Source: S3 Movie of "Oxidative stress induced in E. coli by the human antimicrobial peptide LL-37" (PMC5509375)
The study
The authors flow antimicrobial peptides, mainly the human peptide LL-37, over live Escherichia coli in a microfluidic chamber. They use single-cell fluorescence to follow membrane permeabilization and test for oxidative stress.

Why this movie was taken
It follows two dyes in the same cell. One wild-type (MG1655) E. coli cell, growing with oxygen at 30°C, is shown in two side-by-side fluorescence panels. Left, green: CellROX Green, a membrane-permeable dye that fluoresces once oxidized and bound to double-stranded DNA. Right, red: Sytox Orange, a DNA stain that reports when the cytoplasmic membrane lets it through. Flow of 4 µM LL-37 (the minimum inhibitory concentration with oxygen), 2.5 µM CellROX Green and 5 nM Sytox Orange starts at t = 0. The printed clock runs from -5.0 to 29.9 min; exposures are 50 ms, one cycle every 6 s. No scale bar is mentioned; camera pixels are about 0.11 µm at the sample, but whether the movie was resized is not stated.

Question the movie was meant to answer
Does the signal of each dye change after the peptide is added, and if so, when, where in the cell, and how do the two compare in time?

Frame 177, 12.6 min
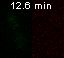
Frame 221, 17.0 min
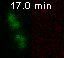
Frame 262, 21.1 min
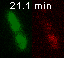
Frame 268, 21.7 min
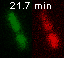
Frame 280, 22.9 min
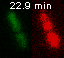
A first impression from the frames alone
CellROX oxidation signal leads the detectable cytoplasmic membrane breach by about ten minutes. CellROX signal leaves baseline at about 10.5 min, builds on both nucleoids and saturates the display by about 20 min. Sytox first appears at 20.8 to 20.9 min. In this cell a detectable Sytox breach therefore cannot cause the CellROX rise. Whether the rise reports more oxidants or more dye entering through a damaged outer membrane is inference. A leak too small for 5 nM Sytox to reveal is not excluded.

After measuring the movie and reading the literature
Oxidation dye lights up before membrane leaks
In the one E. coli cell filmed with both dyes, a dye that reports oxidation began to glow about ten minutes before a second dye showed an inner-membrane breach caused by the human peptide LL-37, which is what the source paper already states and plots for this same cell.

The cause of the CellROX rise cannot be settled from this movie: it shows one cell, at one Sytox concentration, with no control. The order of events can be settled, and it is as the reader said in 1 of 1 cell.

CellROX leaves baseline on both nucleoids at 10.1 min after LL-37 flow begins and Sytox Orange appears at 20.7 min. Across 27 analysis settings the onsets stay at 9.2-10.7 and 20.4-20.9 min, a lead of about 10.2-11.5 min. Clipping flattens the green peak but not either onset, no frame repeats, and green does not bleed into red. Adding faint copies of the real Sytox image showed that an average signal of 0.5% of the later level would have been found; none was. A smaller leak is not excluded, as the reader allowed.

No other movie carries both dyes, so the lead is not testable elsewhere (0 of 4). The S2 cell is compatible. The S5 cell shows a different oxidation dye starting together with Sytox at 23.1 min, so the lead belongs to CellROX, not to every oxidation signal. Nor does it extend to other peptides: the melittin example in S5 Fig jumps within a minute or two.

That the rise means oxidation is inference from the paper's controls. For it: CellROX follows labelled LL-37 into the periplasm in 59 cells; mean peaks are several-fold lower without oxygen, with cyanide or CCCP, or without cytochrome bd; 16 µM LL-37 in fermentation permeabilizes all cells without an abrupt rise; Triton-X gives no signal; old dye stains untreated cells. Against it: cyanide also suppresses the breach, a slow green rise persists in fermentation, and cecropin A, not oxygen-sensitive in potency, gives a small rise and fall. I put oxidation as the main cause at 0.75.

The finding is not new. The abstract states it, the Results give 'some 10 min', and Fig 4A plots this very cell. S6 Fig covers 39 cells, but for peak-to-Sytox lag, where I read 32 of 39 within 1 min, not for the onset lead. The nearest other paper opened, PMC5359317, uses the same dye and considers the same entry rival, without LL-37 or timing. The reading was careful and correct, and it repeats a published main result.

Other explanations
1. Extra dye entry through a damaged outer membrane. For: green rise accompanies peptide entry into the periplasm; residual rise without oxygen. Against: Triton-X on both membranes gave no CellROX increase (earlier work as reported); old dye stains untreated cells; 16 µM fermentation result. Main cause 0.1.
2. Cytoplasmic-membrane leak too small for 5 nM Sytox. For: CellROX is 500 times more concentrated; a leak under about 0.5% is invisible here. Against: no trace of Sytox down to that limit. 0.1.
3. Membrane-potential-driven dye loading. For: low signal with CCCP and KCN, fall at the breach. Against: indolicidin and cecropin A signals are also low, without an obvious potential difference beforehand; dye charge not found. 0.08.
4. Display, bleed-through or splicing artefact. Against: checks and matching Fig 4A. Under 0.02.
These overlap.

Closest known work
PMC5509375 (opened; source): same cell, same lead, same conclusion. Nothing is left as new in the finding.
PMC5359317 (opened at passages), nearest other paper: CellROX Green in E. coli and mycobacteria by flow cytometry, arguing that dye uptake does not explain the signal. Same dye and rival; no LL-37 and no CellROX-Sytox timing.
PMC6338858 (opened at passages): LL-37 on E. coli; cites the source for oxidative stress, no CellROX timing in those passages.
Choi 2015 on CM15: not in the open collection at the id tried; known only through citations in checks.

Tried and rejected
Clipping as cause of the order: rejected. Mask, threshold or smoothing choice: order unchanged in all 27 settings. Hidden slow Sytox rise: none above about 0.5%; my earlier 0.3% limit was too strict and is withdrawn. My earlier remark that the reader's 10.5 min is late is withdrawn: smoothing moved the onset earlier. S2 as replication: not possible without Sytox, and its fixed phase mask is disturbed early by movement or growth. S4 movie decoded, not measured. Literature searches found no direct test of potential-dependent CellROX loading.

